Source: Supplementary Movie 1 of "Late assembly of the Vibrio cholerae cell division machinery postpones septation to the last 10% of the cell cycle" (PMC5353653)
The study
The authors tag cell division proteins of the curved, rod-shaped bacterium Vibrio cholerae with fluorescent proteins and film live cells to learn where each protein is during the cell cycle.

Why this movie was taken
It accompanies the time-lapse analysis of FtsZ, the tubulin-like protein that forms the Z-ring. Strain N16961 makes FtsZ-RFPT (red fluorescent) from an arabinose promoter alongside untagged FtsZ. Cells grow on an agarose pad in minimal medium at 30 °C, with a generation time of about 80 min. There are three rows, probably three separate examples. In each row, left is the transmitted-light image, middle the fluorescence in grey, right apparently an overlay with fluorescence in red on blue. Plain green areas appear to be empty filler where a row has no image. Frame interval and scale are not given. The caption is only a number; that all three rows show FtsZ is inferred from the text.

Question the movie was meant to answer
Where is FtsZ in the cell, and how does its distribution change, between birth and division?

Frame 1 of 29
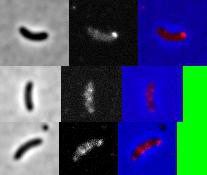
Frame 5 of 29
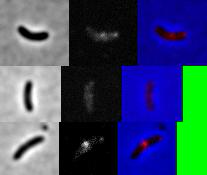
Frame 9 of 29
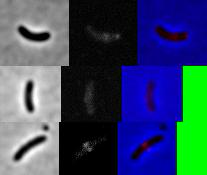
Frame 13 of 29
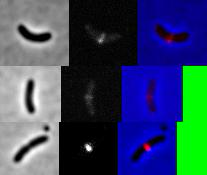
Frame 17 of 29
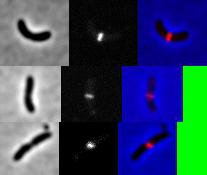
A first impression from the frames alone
The lasting Z-ring forms late, and visible constriction fills only the last few frames before separation. Seen: no cell holds a stable midcell band before frame 10 (lowest) or about frames 13-14 (uppermost, middle), although the cells lengthen throughout. The lowest cell shows a waist by about frames 13-14 and separates at frame 19. The middle cell has a lasting band from frame 14 and separates at frame 25. Inference: with the rough earlier estimate of 2 min per frame and an 80 min generation, a stable ring occupies about the last quarter to third of the cycle and the waist even less. Established: in many E. coli conditions the Z-ring forms well before constriction starts. A long ring-free period would suggest that midcell is kept closed to FtsZ for much of the V. cholerae cycle, plausibly by SlmA on chromosomes that have not yet segregated.

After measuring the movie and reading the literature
Cholera bacteria build their stable division ring late
In 3 of 3 filmed cholera bacteria the division protein FtsZ wanders or is spread through the cell, and only late becomes a lasting ring at the middle; late assembly is the paper's own published conclusion, and the film does not test its cause.

To divide, a bacterium gathers the protein FtsZ into a ring at its middle and then pinches. The first reader noticed that in these cholera bacteria a lasting ring comes late and the pinch later still, and suggested that SlmA on the chromosomes keeps the middle closed. That cause cannot be tested here: the film has no DNA label and no slmA mutant. Nor can cycle fractions be read, because filming starts at the start of imaging, not at birth.

The ring timing is right in 3 of 3 cells. I traced each cell's axis and measured the fluorescence in its central fifth. FtsZ becomes persistently concentrated at about frames 13, 14 and 10. The signal is brightest at the start, so bleaching does not hide an early stable ring, and the two rows without clipped backgrounds agree.

Two parts need correction. Midcell is not empty beforehand: the lowest cell shows midcell FtsZ at frames 3–5, loses it at 6–7 and regains it at 8, and the middle cell flickers at frame 11. The paper's map of 3030 cells likewise shows midcell FtsZ in many cells from about 0.4–0.5 of the cycle. Unstable is a better word than closed. Second, the pinch is not always confined to a few frames. At 3 minutes per frame, the first measurable waist precedes separation by 30 and 18 minutes in the 2 cells that separate. Waist follows ring by 3–9 minutes in 3 of 3.

That waist length first looked at odds with the published 10%, about 8 minutes of an 80-minute cycle. A threshold test weakens this: requiring a deep waist gives 9 minutes in both cells. Growth on the pad also looked slower than stated by length, though less so by area. The paper's Supplementary Figure 5b shows about 12 minutes from SPOR arrival to separation. I keep only a caution that pinch duration depends on its definition.

The finding is the source paper's own title. It reports wandering FtsZ, loose midcell rings at about half the cycle, compaction at about 80%, citing this movie, and constriction from about 90%. It also gives the E. coli contrast and attributes late stabilisation partly to SlmA-bound DNA, without excluding late division proteins. The five other movies use cephalexin, which blocks constriction, so none repeats or refutes the timing. In E. coli about 27% of the cycle separates a persistent ring from FtsN arrival and constriction.

Verdict: ring timing confirmed in 3 of 3 cells; "last few frames" depends on definition; mechanism untested here; already published.

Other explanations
1. Dimness or bleaching hides an early stable ring, about 5%. For: the fusion is only partially functional and made beside untagged FtsZ. Against: signal is brightest early and the same measure finds weak early peaks. Loose early assemblies do exist and are reported.
2. Late division proteins lock the ring, about 25% as a contributor, not exclusive of SlmA. For: FtsK becomes stable at about 80%, with the compact ring. Against: FtsZ precedes FtsK in cephalexin filaments, and FtsZ bands form in ftsI-ts cells at 42 °C.
3. Slow growth or phototoxicity on the pad stretches the last stages, about 35% for absolute durations. For: doubling by length 100–127 min against the stated 80. Against: area-based doubling reaches 74–111 min; the 50-cell maps show the same order.
4. Display contrast creates the ring, about 5%. For: lowest row clipped and saturated. Against: the other 2 rows agree.

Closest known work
Nearest: PMC5353653 (opened), the source itself; same strain, protein, film and conclusion, from 50 FtsZ and 68 brightfield cycles. Nothing of substance is left as new; only a caution remains about how pinch duration depends on the waist definition. 
The paper's reference 1 on SlmA-binding sites in V. cholerae was not found in the searches and not opened; known only through the source text. 
PMC9426451 (passages opened): E. coli; about 27% of the cycle between persistent Z-ring and FtsN arrival, which about coincides with constriction onset. Same kind of measurement, different species; here 3–9 min in 3 of 3 cells. 
PMC4177673 (passages opened): V. cholerae chromosome 1 termini stay together until septum constriction begins; the passages read do not time FtsZ. 
PMC10602287 (passages opened): FtsZ at septa of recovering V. cholerae spheroplasts; no cycle timing in the passages read. 
PMC6315104: abstract opening only.

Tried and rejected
A waist score against broad flanks drifted with cell bending and was replaced by a local dip scored against each cell's own baseline. The idea that the pinch clearly contradicts the paper's 10% was narrowed after the threshold test. Cycle fractions were rejected because birth is not filmed. The five cephalexin movies were rejected as replicates. Duplicate frames, bleaching and clipping do not explain ring onset. Scores after the middle and lowest cells separate are meaningless, because one axis is fitted to two cells.

